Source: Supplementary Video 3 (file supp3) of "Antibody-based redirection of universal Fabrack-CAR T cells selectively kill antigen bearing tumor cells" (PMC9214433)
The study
The authors build human CAR T cells ("Fabrack" T cells) that carry a small peptide, the meditope, instead of a tumour-binding domain. The peptide binds antibodies engineered with a matching pocket (memAbs), which are meant to set which antigen the T cells recognise.

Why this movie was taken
It belongs to a set of live recordings of a mixed tumour culture. MDA-MB-468 human breast cancer cells, negative for HER2 and CD33, were made to express either HER2 with GFP (green) or CD33 with DsRed (red). Equal numbers (20,000 each) were plated overnight, then 20,000 Fabrack T cells were added; no fluorescent label is described for the T cells. Conditions in the set: no antibody, clinical trastuzumab (anti-HER2, cannot bind the T cells), HER2 memAb, CD33 memAb, or both memAbs. The file carries no label, so which condition this is remains unsure. Single panel, green and red overlaid; widefield microscope, one image every 10 min for 24 h. No scale given.

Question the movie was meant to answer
What happens to the green and the red tumour cells over time with T cells under this antibody condition?

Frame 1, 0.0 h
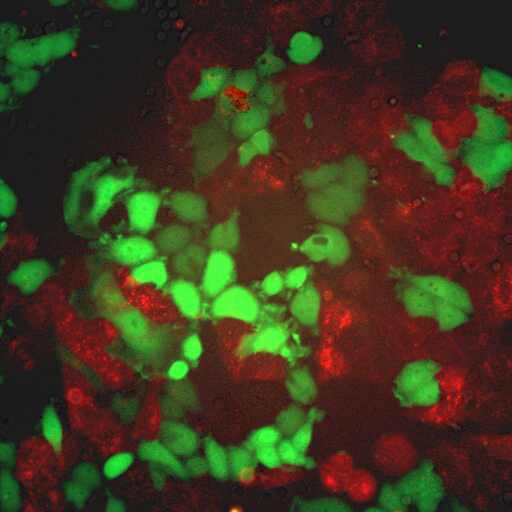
This is a mixed culture of one breast cancer line split into two antigen identities: HER2 cells marked by GFP and CD33 cells marked by DsRed. The Fabrack T cells cannot recognise either antigen alone. A memAb must bind the tumour antigen and also hold the meditope on the CAR. That bridge should cluster the CAR, trigger T-cell signalling and, as known from other CAR T cells, direct perforin and granzymes into the bound target. Because the reporters report on cell integrity, a dying target should round up, bleb and lose fluorescence as its membrane leaks. The test is whether one population dies while its neighbours survive.

At the start both populations are largely intact. They form attached, spread islands in which HER2 and CD33 cells touch directly, so T cells can meet both. GFP fills cell bodies evenly but varies widely between cells, probably reflecting uneven expression. DsRed is dimmer and often punctate, probably from protein gathered in aggregates or lysosomes. A few cells of each type are already rounded, which could mean division, weak attachment or early damage. One HER2 cell right of centre already holds a dark oval inclusion, so inclusions need not result from long contact with T cells. Small unlabelled cells, some round and some elongated, lie in the gaps and over the islands; these are probably the T cells, mostly scattered and not yet massed on either target.

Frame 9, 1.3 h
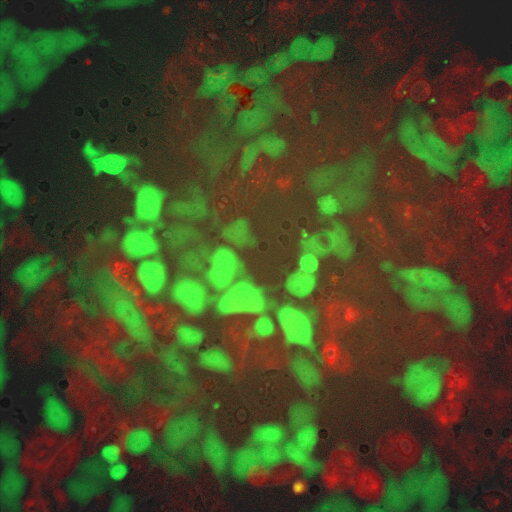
Both tumour populations remain largely intact, and the culture is dominated by cell movement and division rather than killing. In the lower left, one HER2 cell rounds up, stays round for over half an hour, elongates and becomes two small round cells. That is the timing of mitosis, so rounding alone cannot be counted as death here. The notched HER2 cell at the top re-spreads as two joined cells by 1.0 h, probably a division already under way at the start.

Other HER2 cells change their adhesion: the broad fan-shaped cell at the island's left edge pulls in to a compact, bright body by 1.3 h. The fainter fine processes may partly reflect a focus shift. One HER2 cell is from 0.8 h a small sphere covered in knobs, which suggests cortical blebbing and is the best candidate for early apoptosis, although it still retains GFP. A DsRed cell wedged among HER2 cells narrows and separates into two bodies, probably because one of two overlapping cells is crawling away, though damage is possible. The presumed T cells remain scattered, so selective engagement is not yet evident.

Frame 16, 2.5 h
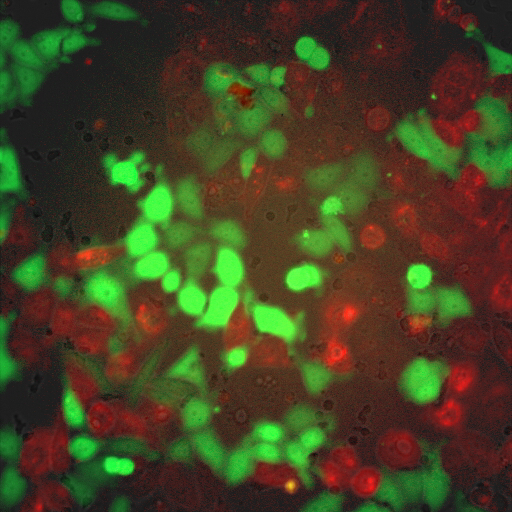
The tumour cells keep moving and cycling, and losses are at most isolated: both reporters stay inside nearly all cells. The DsRed cell wedged beside the HER2 island stretches, rounds briefly, then slides out to the left as an intact spindle while a neighbour stays behind, which is migration.

Rounding occurs in both populations. One HER2 cell of the right-hand trio balls up around 2.0 h and stays round and bright, and separate DsRed cells become smooth spheres between 1.3 and 2.5 h. Mitosis and early loss of adhesion both remain possible. Beneath that trio, a CD33 cell that was flat at 2.3 h has drawn into a granular body by 2.5 h, the first possible death; a few small round bodies beside it could be T cells or shed vesicles. The HER2 cell at the island's left edge elongates, fans out and contracts again, ending with several lobes; these may be protrusions or early blebs. The knobbed HER2 cell still holds GFP after more than an hour, so its membrane has not ruptured.

Several presumed T cells are now elongated, suggesting crawling, but they show no clear preference for either target.

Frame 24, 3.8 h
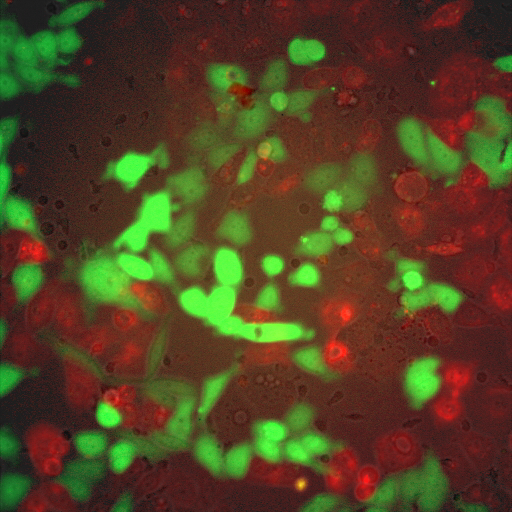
Both populations are dividing, while one or two CD33 cells look like real losses. The HER2 cell that rounded in the right-hand trio becomes two spheres by 3.2 h, so it was in mitosis. Above the centre, another HER2 cell rounds by 3.0 h and is a small pair by 3.8 h. CD33 cells do the same: one smooth DsRed sphere right of centre becomes two bodies at 2.7 h that spread again by 3.7 h, and another above it is a pair by 3.0 h. Rounding of a CD33 cell is therefore not evidence of attack by itself. The earlier lower-left HER2 daughters are spreading again, and the left-edge HER2 cell has re-spread, so its lobes were more likely protrusions than blebs. The knobbed HER2 cell remains unchanged and still holds GFP.

Below that trio, the granular DsRed body breaks into scattered granules between 2.7 and 3.2 h, without re-forming a cell. This fits death and fragmentation better than division. Another rounded DsRed cell near the upper HER2 island shrinks into a granular clump from 3.0 h. CD33-directed killing would explain both, but so would background death; the few small round bodies beside the first are not a T-cell cluster, and most DsRed cells persist.

A dark, round inclusion appears in one elongated HER2 cell: perhaps a vacuole, or a small cell inside or above it.

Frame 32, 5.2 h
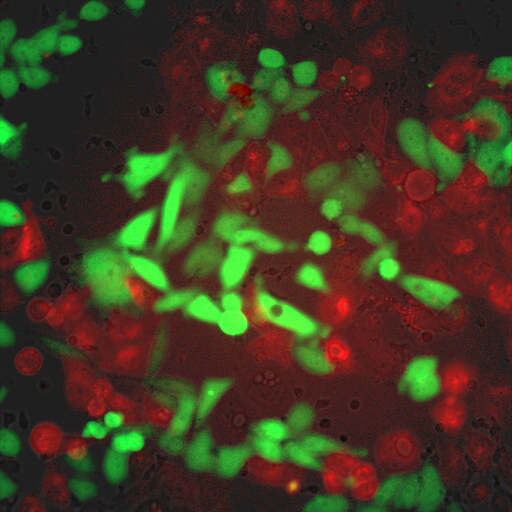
HER2 cells continue to divide and move with no clear loss, while rounding becomes more common among CD33 cells. The pair at the top separates into two compact cells, and the daughters born around 3.2 h flatten and elongate, confirming completed divisions. Two bright HER2 cells at the left edge part into spindles. Another HER2 cell right of centre balls up from about 4.5 h, perhaps entering mitosis. The lower-left sphere, round for over an hour, becomes smaller rounded bodies by 5.2 h; division is likely, but its lobed edge leaves blebbing possible.

Several DsRed cells, mostly at the lower left and the top, and one large one below the right-hand HER2 island, are now smooth spheres that keep their reporter. Two CD33 cells have already divided from this shape, so mitosis is the simpler reading, with early CAR-driven injury still possible; no T-cell cluster marks them, and the earlier granular remains have not re-formed.

The knobbed HER2 cell keeps both its knobs and its GFP after four hours, so its membrane is intact and the apoptosis reading weakens. The inclusion in the elongated HER2 cell persists and enlarges, fitting a swelling vacuole or an engulfed cell.

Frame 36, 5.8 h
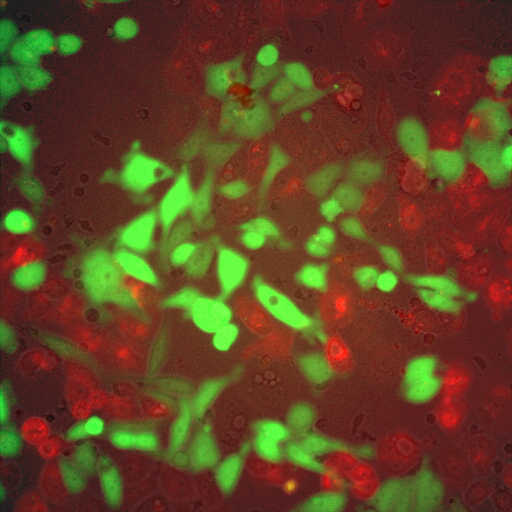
Rounded CD33 cells begin to change shape abruptly, but division explains this at least as well as death. The large smooth DsRed sphere below the right-hand HER2 island, round since 3.7 h, turns within ten minutes at 5.8 h into a dimmer, wrinkled, uneven body. A rounded DsRed cell near the top, lying over older granular remains, becomes several lobes at 5.8 h. Membrane blebbing and failure could look like this, but so could the start of cytokinesis, and two CD33 spheres became pairs earlier. No T-cell cluster marks either. DsRed haze also rises in empty areas, so shape is safer evidence than brightness.

The HER2 population keeps dividing. The cell that balled up right of centre becomes two bodies at 5.5 h, so it was probably mitotic, and the lower-left bodies begin re-spreading, favouring division over blebbing. The knobbed cell still holds GFP.

The earlier inclusion no longer enlarges, and similar dark discs now appear in two other HER2 cells. They match the size of nearby round unlabelled cells, so T cells lying on or within these cells are as plausible as vacuoles.

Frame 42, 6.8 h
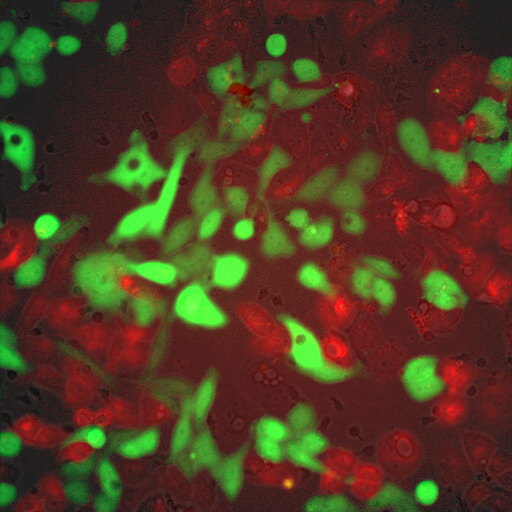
CD33 cells are dividing alongside HER2 cells, with one clear CD33 loss among them. The wrinkled DsRed cell below the right-hand HER2 island resolves into two smooth bodies by 6.0 to 6.3 h, one riding over a HER2 neighbour before settling lower down as a smooth sphere; that fits division after a two-hour round phase better than collapse. In the lower left, a DsRed sphere splits at 6.0 h and its daughters flatten and elongate by 6.7 h, so that rounding was mitotic. The lobed DsRed cell near the top shows two overlapping smooth bodies at 6.3 h, then a compact one, and stays unresolved.

The loss is a neighbour of the first: spread at 6.3 h, it shrinks into a spiky granular clump by 6.5 h. CD33-directed killing or background death could cause this single event, and no T-cell cluster marks it.

HER2 cells stay attached and motile. The dark disc in one HER2 cell moves from its edge to its centre and is briefly kidney-shaped at 6.0 h, which suits a soft, living body better than a fixed vacuole, and another travels with its cell as it changes shape. An engulfed or burrowing cell is now at least as likely as a vacuole. The knobbed HER2 cell shifts position but keeps its knobs and its GFP.

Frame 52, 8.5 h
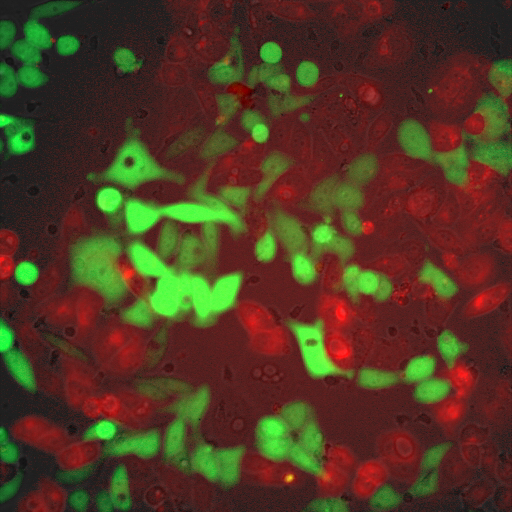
Both populations are completing divisions, so neither is under effective attack. The lower-right HER2 sphere becomes a pair at 7.3 h, and its presumed daughters flatten by 8.5 h. Below the upper island, another rounds by 7.7 h and forms a pair at 8.2 h. Beside the bright left-hand cells, a HER2 sphere resting against a dim neighbour has stayed smooth and undivided since 6.8 h, so some rounded cells wait far longer than half an hour. One upper-left HER2 cell has become ragged with small knobs, perhaps early blebbing, but keeps GFP.

The clearest CD33 division so far is at the lower right: a flat DsRed cell rounds up between 6.8 and 7.0 h, becomes two at 7.5 h, and by 8.5 h the daughters lie flat with a straight border between them. The lobed cell near the top is two smooth, equal bodies by 7.2 h, which favours division over bubbling death. The spiky DsRed clump contracts and by 7.2 h is probably the compact sphere stuck beside a HER2 cell, a dense remnant that still holds DsRed. Granular remains persist below the right-hand HER2 island.

CD33-directed killing is not supported: no T-cell clusters appear, and most DsRed cells persist. The dark discs stay inside HER2 cells without killing them.

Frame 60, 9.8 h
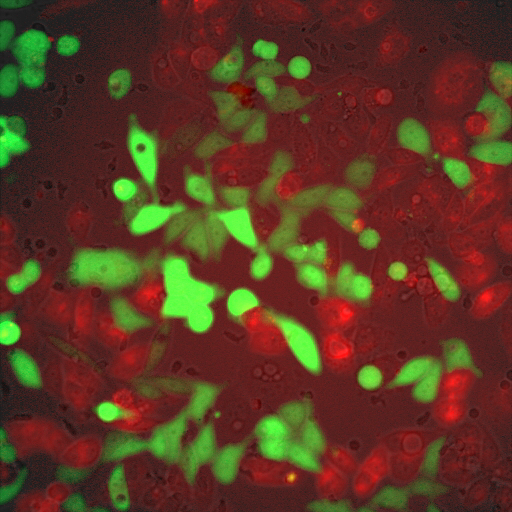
HER2 cells are still dividing, and as a population they are drawing in from their spread shape. The GFP-covered area is now about a fifth smaller than at the start while the number of GFP bodies has not fallen, so contraction and smaller daughters explain it rather than loss. The sphere at the left edge splits by 8.7 h and stays paired, and the sphere at the top becomes a pair by 9.8 h. The long-rounded sphere near the triangular HER2 cell also splits at 8.7 h, yet its two bodies overlap and look like one by 9.7 h; they may be stacked, or cytokinesis may have failed.

The brightest HER2 island contracts into a smooth, lobed mass while its right-hand member rounds and separates. Mitosis, cell-cell pulling or early CAR-driven injury could cause this, but all keep GFP.

The upper-left ragged HER2 cell smooths into an oval, weakening my blebbing suggestion. The disc in the elongated HER2 cell disappears without killing it, fitting a vacuole or a transient overlying or engulfed cell.

Among CD33 cells, the lower-left pair of small rounded bodies, present since about 3.5 h, stays granular but does not break up, so it is not clear evidence of death. No T-cell cluster marks either population.

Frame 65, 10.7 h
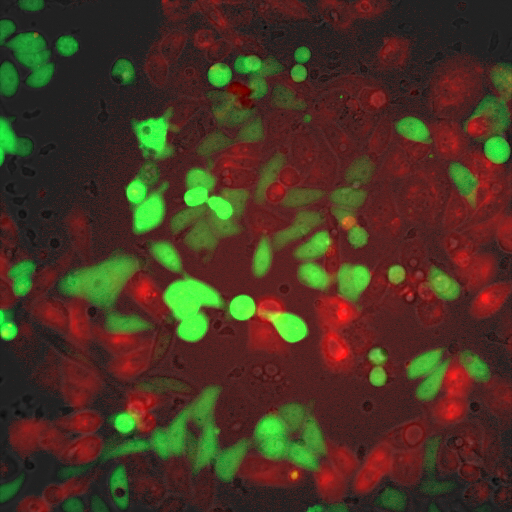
HER2 cells are still completing mitosis, so antibody-directed killing is not stopping this population. The triangular HER2 cell rounds by 10.2 h, stays a smooth sphere for about 20 minutes, then splits into two at 10.7 h. The spheres at the top and lower right each become pairs by 10.5 h. Newly rounded HER2 cells at the right edge and in the upper island may be next.

The contracted HER2 island releases one member as an intact spindle, so cell movement explains at least part of its reshaping and weakens my early-injury suggestion. The disc-bearing elongated cell is less clear: its tail snaps back between 10.3 and 10.5 h, leaving a compact, ragged body. Lost adhesion, pre-mitotic retraction or early injury could all do this; it keeps both GFP and the disc.

A rounded central CD33 cell contracts, then two smooth bodies appear by 10.5 h, favouring division over fragmentation. Most CD33 cells persist, and no T-cell cluster marks either target, so selective killing remains unproven.

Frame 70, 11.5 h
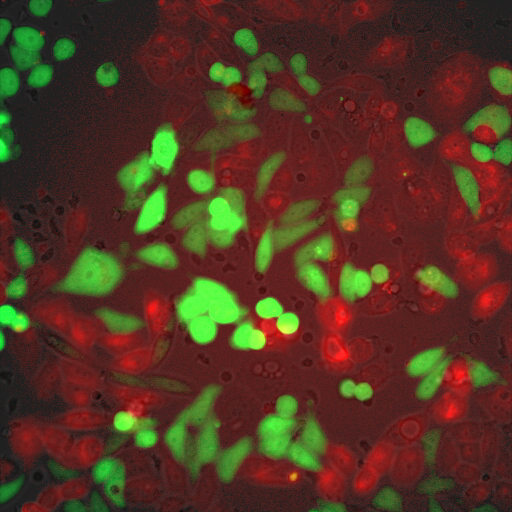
HER2 cells pass through mitosis on a normal schedule, the strongest sign yet that they are not under effective attack. The tailed central HER2 cell retracts into a sphere by 10.8 h, holds it for about 20 minutes, and becomes two knobbly bodies at 11.3 h that are smooth by 11.5 h. Such brief blebbing is known from cytokinesis (PMC6933522), so knobs alone do not mean apoptosis. Its round neighbour divides at 10.8 h, and the right-edge and upper-island spheres also become pairs. The earlier top daughters flatten again.

The ragged disc-bearing cell extends a process at 11.3 h before contracting again, favouring motility over injury; its disc is plain at 11.3 h and masked at 11.5 h.

Among CD33 cells, the spread one beneath the dividing central HER2 cells draws up into rounded lobes, by division or fragmentation. Pale, DsRed-poor vesicles lie over the old granular remains right of centre, so they mark an earlier death rather than a new one, and the small rounded lower-left pair persists unchanged. Most CD33 cells persist without T-cell clusters, so selective killing remains unproven.

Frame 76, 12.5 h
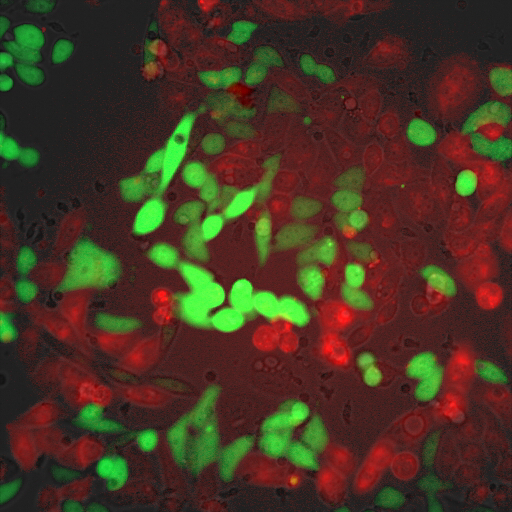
HER2 cells are completing division and resuming migration, so they show no broad loss. The central knobbly daughters pack together, then part into an oval and a spindle by 12.5 h. The bright daughters lower down elongate and rejoin the neighbouring island, while a spindle at the right rounds by 12.2 h, probably entering mitosis. The ragged disc-bearing cell stretches into a smooth spindle, supporting motility over injury, with its disc plain again by 12.0 h.

CD33 cells remain mixed. Beside the brightest HER2 island, one rounds by 11.8 h with bright internal granules, then becomes two lobes at 12.5 h: division or early fragmentation. At the upper left, a DsRed cell turns bubbly between 11.7 and 11.8 h, probably dying. A wandering HER2 cell, which also carries a dark disc, reaches it by 12.2 h and narrows to a crescent, perhaps squeezed, perhaps damaged.

Several lower-left CD33 cells stay spread, and no T-cell cluster marks either target, so antigen-selective killing remains unproven.

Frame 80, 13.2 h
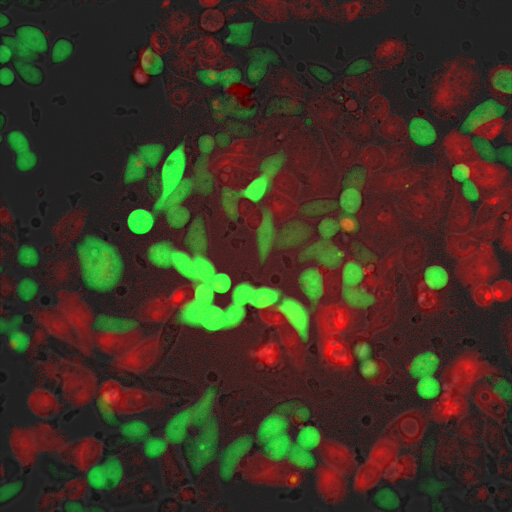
CD33 cells are still completing divisions, which argues against efficient CD33-directed killing. The two-lobed cell beside the brightest HER2 island re-attaches and elongates as two bodies by 13.2 h, so I now favour division over early fragmentation. The DsRed sphere at the far right also becomes a pair. One lower-right CD33 sphere stays smooth until 13.0 h, then within ten minutes becomes two wrinkled, blebbing lobes; this matches the brief wrinkling seen when the large CD33 sphere divided near 6 h, so cytokinesis is likelier than death. Below the bright island, one of two rounded CD33 cells becomes spiky from 12.8 h, by death or mitotic blebbing.

HER2 cells keep cycling. The rounded right-hand cell splits at 12.7 h and a dimmer central sphere at 12.8 h, while several others round up, probably for mitosis. One bright daughter crawls into the neighbouring island. The crescent-shaped HER2 cell becomes compact and keeps GFP, favouring squeezing over damage, though injury remains possible. No T-cell cluster marks either target.

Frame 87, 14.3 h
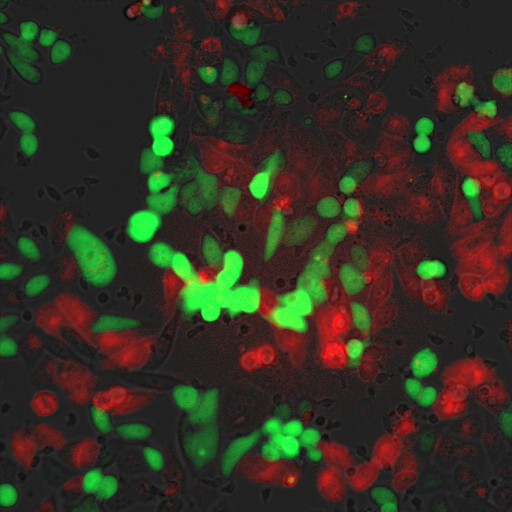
HER2 cells divide in a burst, and their daughters keep GFP, so this population still shows no effective killing. The GFP-covered area is now almost half its starting value while the number of GFP bodies is unchanged, so the cells have become rounder and smaller rather than fewer. The spindle that seems to be the disc-bearing cell snaps into a sphere by 13.3 h, holds it for 20 to 30 minutes, blebs strongly at 14.0 h, then settles into two smooth bodies. The disc did not stop it cycling, and its brief blebbing looks like cytokinesis. Spheres in the lower island and right half also become pairs. Another, left of the brightest island, splits at 13.5 h but looks single by 14.3 h, through overlap or failed cytokinesis. At the upper right, a rounded HER2 cell breaks into two ragged lobes, by division or early fragmentation.

Two CD33 cells that had turned spiky or wrinkled, below the bright island and at the lower right, are now each two smooth bodies, so they were dividing, and the far-right CD33 pair re-spreads. Real losses also occur: right of centre a CD33 cell contracts into a granular clump at 13.3 h and scatters by 14.0 h, and at the lower right a cell holding a round inclusion shrinks to a spiky clump at 13.7 h. A third granular clump, near centre, may be dying or dividing. No T-cell cluster marks either population.

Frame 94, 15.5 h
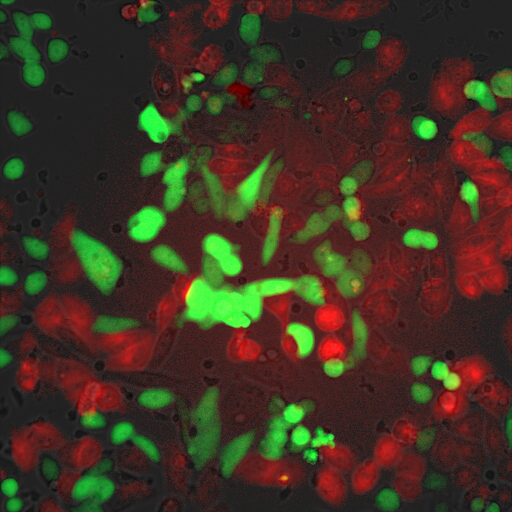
HER2 cells still cycle and migrate, but two new spots of possible HER2 death appear. A textured sphere at the lower right becomes a pair at 15.2 h, and the far lower-left sphere also splits. The ragged upper-right lobes smooth within about twenty minutes, so I now favour division over fragmentation. The brightest island sheds cells that elongate, and one curls into a crescent against a rounded CD33 cell.

Two members of the lower HER2 cluster are smooth at 14.7 h, knobbed from 14.8 h and break away as ragged lumps by 15.3 to 15.5 h. Near the top, another goes from a smooth oval to knobs at 14.7 h and small lobes by 15.3 h. Post-mitotic blebbing usually settles sooner here, so apoptosis is becoming likelier for both. The dark disc reappears in one daughter of the disc-bearing cell from 14.7 h, so the inclusion was probably handed on at division.

The central CD33 clump disperses into dim granules, favouring death, while another CD33 cell balls up smoothly, perhaps for mitosis. The last frame's higher DsRed haze is background. No T-cell cluster marks either population.

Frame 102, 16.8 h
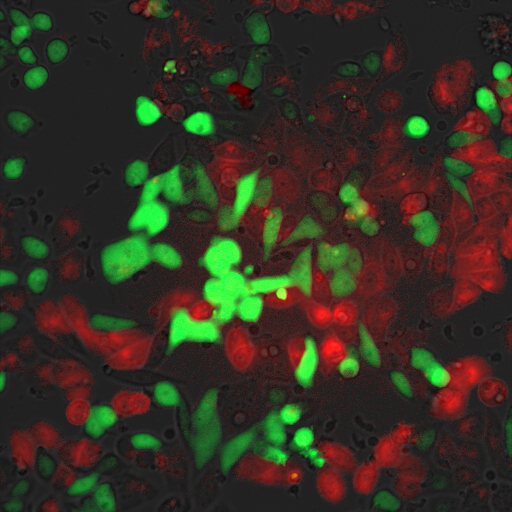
The HER2 cells now show their first convincing isolated deaths, though most still move and divide. The knobbed members of the lower cluster do not smooth out as earlier daughters did; about two hours after the first knobs they are small fragments, and the lobed cell near the top has shrunk to a speck. I therefore favour apoptosis over post-mitotic blebbing for both.

Elsewhere, the disc-bearing bright cell separates from its neighbour by 16.0 h, stretches downward and pulls back, and its disc is only faintly visible at 16.8 h. One member of the brightest island curls around a CD33 cell, then spreads into an angular cell. The island's right arm carries a small GFP sphere from 16.3 h, probably a shed bleb or fragment. The right-hand pair flattens after division.

A smooth CD33 sphere divides by 16.0 h. At the right, however, a spread CD33 cell contracts at 16.3 h into a bright granular body with pale blisters, pressed against a HER2 cell, and is probably dying. Upper-left DsRed cells also look more granular. A granular aggregate appears at the upper right by 16.8 h, possibly T cells or debris. Deaths in either population could be background.

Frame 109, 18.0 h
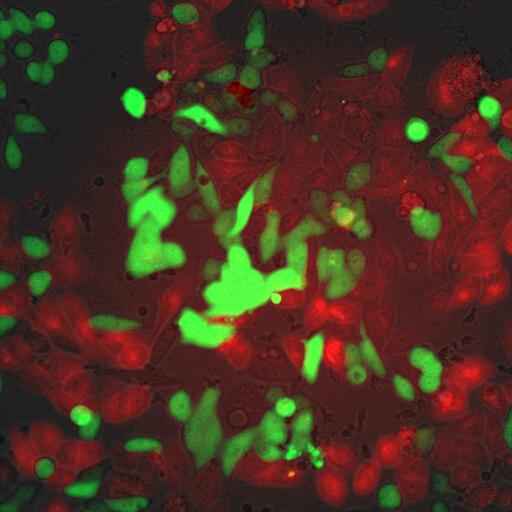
HER2 cells remain adhesive and motile, so the deaths seen last time have not spread through this population. The large polygonal cell left of the brightest island pulls in its outer edge by 17.2 h, rounds against its neighbours, then re-spreads by 17.7 h. The brightest island flattens from separate lobes into one continuous patch. A sphere in the lower cluster spreads after 17.7 h, while the fragments beside it persist, supporting local death. One upper-left HER2 cell has become a pair by 17.0 h, probably by division. The disc in the bright wandering daughter is plain again, and another opens in a dim HER2 spindle from 17.2 h, again without killing it.

CD33 cells are mostly intact, and the central rounded pair flattens. The rounded CD33 cell pressed against a right-hand HER2 cell stays bubbly and does not re-spread, which supports death. The upper-right aggregate moves onto a large rounded CD33 mass from 17.2 h, the first plausible candidate for a T-cell cluster on a target. It could equally be drifting debris, and the mass keeps DsRed, so killing is not shown.

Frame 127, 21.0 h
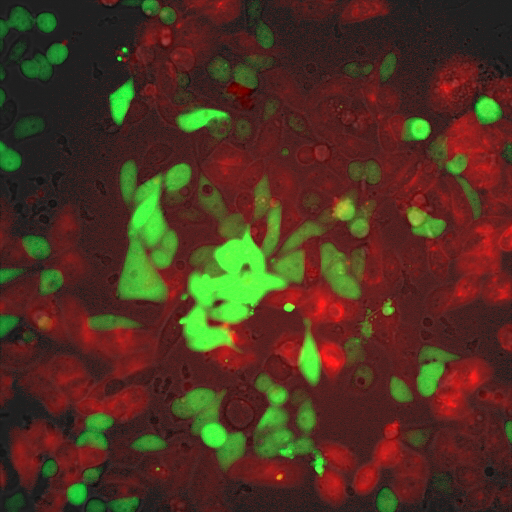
HER2 cells are still completing mitosis while isolated deaths continue, so the population is not being swept away. Beside the polygonal left-hand cell, a HER2 cell becomes a sphere by 19.5 h, then two that flatten by 21.0 h. The cell right of centre rounds by 19.5 h and is a pair by 20.0 h. The bright spindle crawls down into the brightest island.

Two neighbouring HER2 cells right of the island follow a different course. One rounded cell dims abruptly: its peak GFP falls roughly fivefold between 17.8 and 18.7 h while a neighbour stays constant, leaving a faint flat body with a dark disc. That could be a leaking membrane, although flattening or a sphere drifting off cannot be excluded. The other, a spindle, balls into a bright lobed body at 18.7 h, is still lumpy at 20.0 h, and breaks into a trail of small GFP vesicles by 21.0 h. This fits apoptosis, the clearest case yet. Background death or T-cell killing could cause it.

CD33 cells mostly persist, and a rounded one above centre seems to divide by 21.0 h. The aggregate-covered CD33 mass stays granular and keeps DsRed three hours on, weakening the T-cell killing idea. Selective killing of either population remains unproven.

